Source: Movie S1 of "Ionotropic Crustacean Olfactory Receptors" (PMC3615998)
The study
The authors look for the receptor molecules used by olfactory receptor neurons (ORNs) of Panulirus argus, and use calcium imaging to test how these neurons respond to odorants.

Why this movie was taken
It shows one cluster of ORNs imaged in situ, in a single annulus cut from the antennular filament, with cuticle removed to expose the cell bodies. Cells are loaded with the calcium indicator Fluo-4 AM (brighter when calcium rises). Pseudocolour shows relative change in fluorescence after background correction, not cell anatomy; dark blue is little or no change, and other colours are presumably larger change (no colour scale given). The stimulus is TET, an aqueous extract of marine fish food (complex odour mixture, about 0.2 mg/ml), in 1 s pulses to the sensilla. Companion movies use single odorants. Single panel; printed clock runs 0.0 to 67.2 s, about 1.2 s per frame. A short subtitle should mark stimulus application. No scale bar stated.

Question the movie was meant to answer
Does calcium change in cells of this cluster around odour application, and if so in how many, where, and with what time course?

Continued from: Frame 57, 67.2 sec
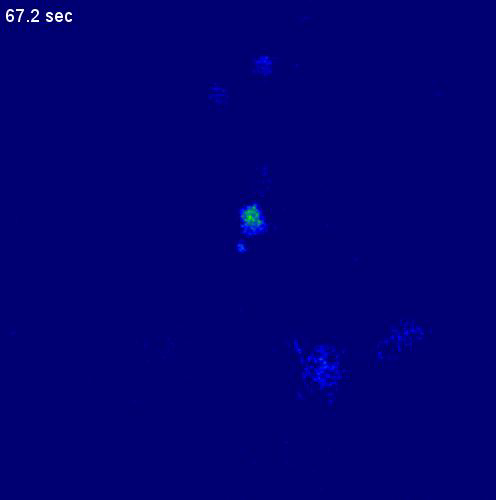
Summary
Lobster receptor neurons detect odour on dendrites inside the sensillum. Depolarisation and spiking then probably admit calcium into the soma, where Fluo-4 reports it. The cluster was near baseline at 0.0 s. One mid-cluster neuron had a brief transient from 4.8 s, as the TET label appeared, and had nearly recovered by 9.6 s.

Scattered neurons began rising together at 10.8 s, widened to about a dozen by 13.2 s and held a broad plateau until about 19 s. Calcium rose within nearly fixed cell outlines, with no wave passing between cells, so each neuron probably handled its own load. Recovery was individual: the compact soma below the upper row was near baseline by about 25 s, the large group declined from about 24 s, and the second upper soma fell slowly and was still slightly raised at 67.2 s. The first mid-cluster neuron probably burst again at about 18, 24 and 32 s, overlapping a neighbouring odour responder, and three more times from 54 s, out of step with the others.

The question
Largely answered. Calcium clearly rises after TET: only weak patches at 10.8 s become about a dozen clear soma-sized signals by 16.8 s, plus several fainter ones. They form an upper row, a middle pair and a large adjoining group, with apparently silent tissue between. The time course is a shared onset, a peak over 5–10 s, and recovery lasting from roughly 10 s to over 50 s.

The link to TET is strong but indirect. This movie has one label and no blank pulse, and the rise lags the label by 6 s. Yet in companion movies with other odorants, the first responses also start near 12 s after a label at 4.8 s, and arginine responses recur every 60 s, while the labels are spaced unevenly. The label therefore marks delivery only loosely. The responding fraction is unknown because silent neurons are invisible; about 300 neurons serve each sensillum (PMC3325939), and overlapping somata make the count approximate.

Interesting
1. Neurons sharing one onset keep calcium raised for very different times. Some may encode odour onset and others its persistence. The difference is clear: the second upper soma took over three times as long as the compact soma to fall through the same signal range. Its cause is uncertain. Paired spike recording and calcium imaging, with a dye tracer for odour delivery, would separate firing, clearance and lingering odour.

2. One neuron probably bursts spontaneously. Signals centred on the same place peak near 6, 18, 24, 32, 55, 60 and 65 s, on both sides of the odour response, with a quiet gap at about 41–53 s. Odour might reset its rhythm, as reported for lobster bursting neurons (PMC7224200), but one pulse can't show this. Confidence is moderate for bursting, since a neighbour's signal overlaps the middle peaks, and low for resetting. Longer recordings with pulses at different phases would test this.

3. Several strong responders adjoin, especially in the large group. Neighbours might share receptors or birth dates, or simply lie in the focal plane. Confidence is low. Single odorants, three-dimensional imaging and receptor in situ hybridisation on the same cells would help.

